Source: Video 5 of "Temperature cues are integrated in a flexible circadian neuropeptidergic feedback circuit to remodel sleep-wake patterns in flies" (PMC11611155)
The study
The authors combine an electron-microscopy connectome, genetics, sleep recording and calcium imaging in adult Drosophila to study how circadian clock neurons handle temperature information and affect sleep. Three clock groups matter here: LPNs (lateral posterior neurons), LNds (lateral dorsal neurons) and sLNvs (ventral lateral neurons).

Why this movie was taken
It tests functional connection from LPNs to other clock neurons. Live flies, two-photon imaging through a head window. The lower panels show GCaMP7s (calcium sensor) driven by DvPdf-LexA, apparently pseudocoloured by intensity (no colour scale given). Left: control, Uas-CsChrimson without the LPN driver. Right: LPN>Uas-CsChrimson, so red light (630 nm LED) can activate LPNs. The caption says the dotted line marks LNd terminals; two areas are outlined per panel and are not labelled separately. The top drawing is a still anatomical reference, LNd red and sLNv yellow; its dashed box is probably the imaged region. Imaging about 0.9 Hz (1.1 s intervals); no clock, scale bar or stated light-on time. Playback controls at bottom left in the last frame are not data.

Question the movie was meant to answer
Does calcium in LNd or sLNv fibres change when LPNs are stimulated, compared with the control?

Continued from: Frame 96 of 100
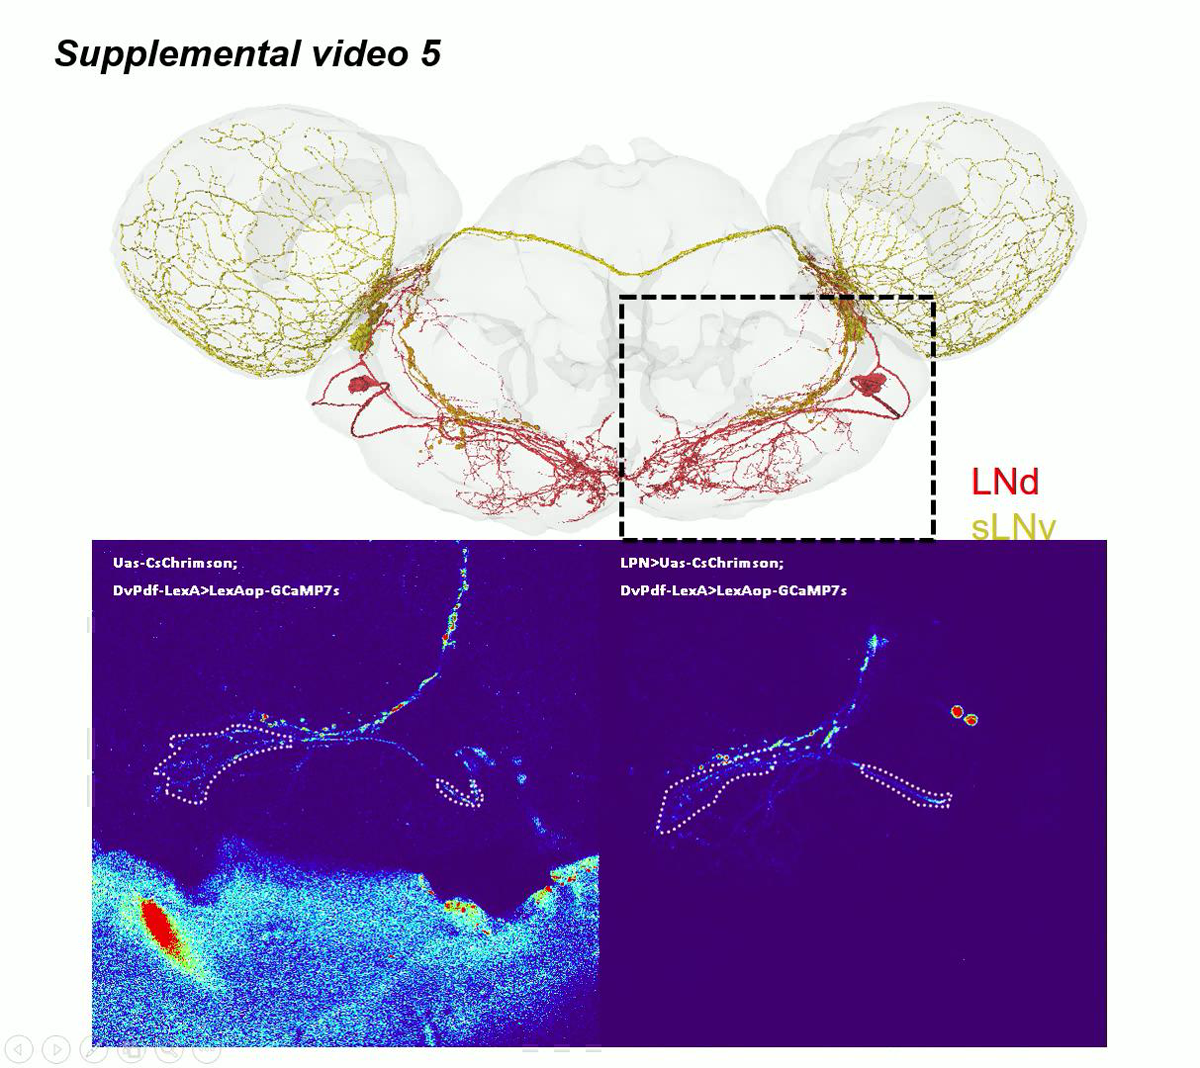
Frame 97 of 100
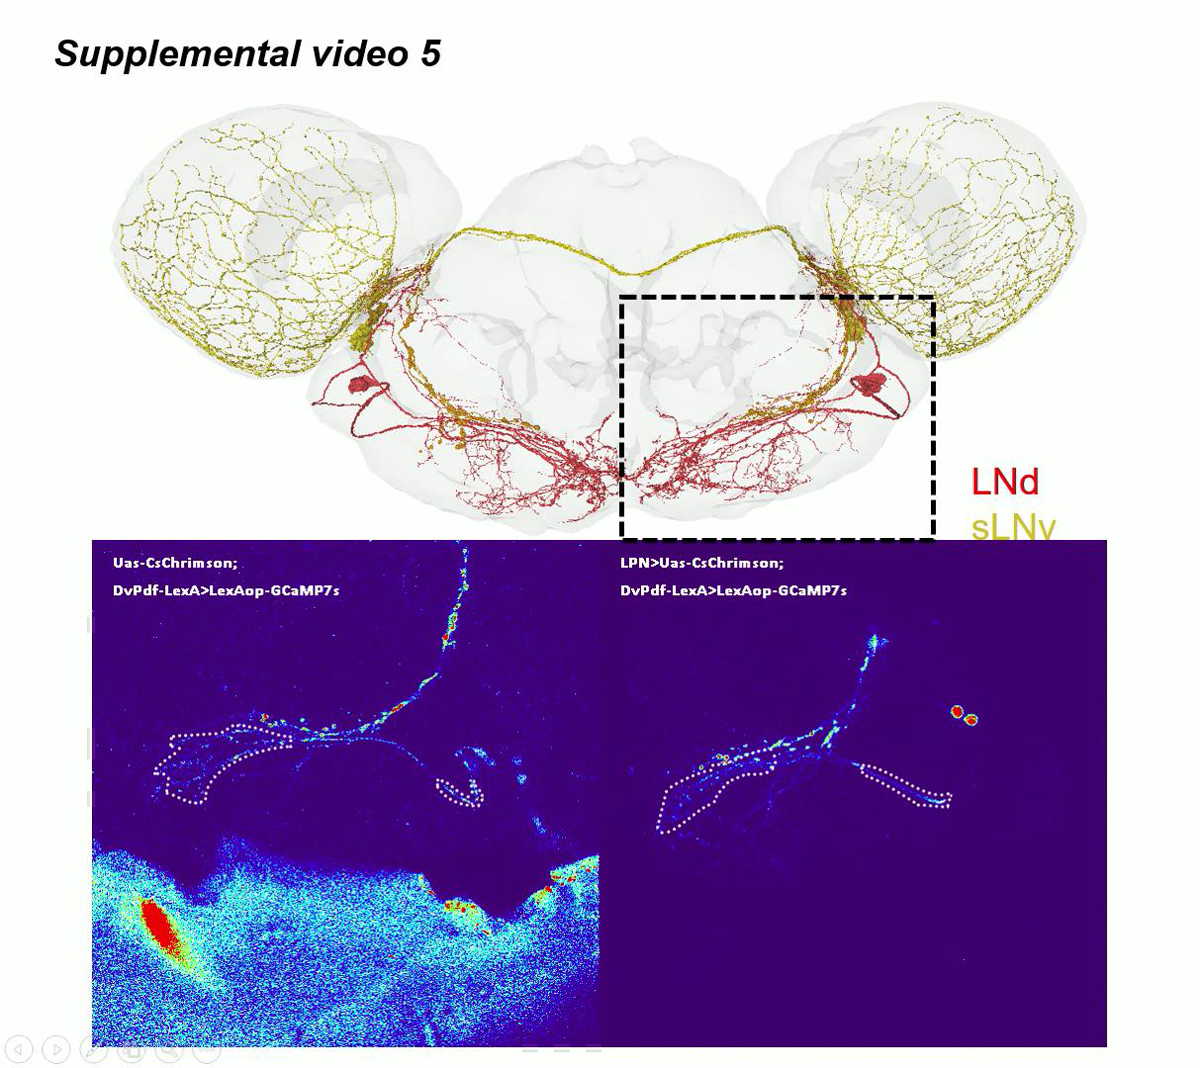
The clock fibres shown here are again those of the opening scan, from before the light, which the movie is holding at its end. The LNd terminals and bundle beads of both flies match that first image down to the background speckle. Their GCaMP7s signal is the resting level before LPNs were driven, so it carries no information about how LNds fare after inhibition.

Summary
Clock neurons influence one another through transmitters and peptides, shaping activity and sleep. The movie holds 20 different scans, each repeated for about five frames; at 1.1 s per scan with none skipped, it spans about 22 s. In the first five scans (frames 1–25) the LPN>CsChrimson fly kept resting calcium in its LNd terminals, varying by about a third either way. Red-light bands filled parts of the next five scans (frames 26–49), when LPNs should have been firing. LNd calcium was near its earlier level in the first light scan. By the second (frame 31) GCaMP7s had fallen to about half in the medial LNd arbor and about 40% in the lateral neurite, and both stayed low until the light ended. The main bundle, probably including sLNv varicosities, stayed within about 10% of its pre-light level throughout. LNd calcium began returning in the second dark scan (frame 55), was near its pre-light level in the medial arbor by the third (frame 60), rose above it in the sixth (frame 73) and stayed at or above it to frame 95. The simplest reading is that LPN output reversibly holds LNds down. The driverless control's medial LNd arbor kept its signal, and its thin neurite flickered in and out before, during and after the light, probably through brain movement. Frames 96–100 repeat the opening scan and are not late recovery.

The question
LNd calcium falls when LPNs are stimulated and returns afterwards, without a matching change in the control. Frames 21–25, 31–49 and 55–76 show this best; frames 25, 45 and 73 give the clearest contrast. The sLNv fibres show no clear response, but they are not labelled separately and run beside LNd fibres in the bundle, so a small effect could be missed. Strands along the bundle's lower edge fell and returned with the LNds and are probably LNd fibres.

The movie answers the question partly: fairly convincingly for LNds, weakly for sLNvs. It shows one fly per genotype with an unknown colour scale, and the light timing is inferred. It supports functional inhibition, but cannot show that the connection is direct or which transmitter carries it. Connectomes do contain LPN synapses onto LNds [PMC12084497].

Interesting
1. The LNd fall was nearly complete within about one scan, whereas recovery took three or more. GCaMP7s usually brightens faster than it dims, so the slow return is unlikely to be the sensor alone and could reflect lingering peptide, second messengers or slow network recovery. Confidence is low to moderate, because the light is probably pulsed and the scan interval is inferred. Test with faster imaging and knockdown of glutamate-gated chloride channels or allatostatin A receptors in LNds.

2. LNd terminals had calcium to lose, so LNds may be tonically active at rest, and LPNs may work by removing that drive. A companion movie's caption reports that LNd activation raises LPN calcium, so together they could form a negative feedback loop. Confidence is moderate, because sensor brightness is not absolute calcium. Test with LNd electrophysiology, tetrodotoxin, and imaging at different times of day and temperatures.

3. The LNd arbor and fine branches overshot their pre-light level by about half in the sixth dark scan, and the medial arbor stayed 20–40% above it, while the main bundle did not. This could be a rebound after inhibition. Confidence is low, because slow focus drift could favour the same fine branches. Test with volumetric imaging, a calcium-insensitive reference marker, and longer recordings from many flies.

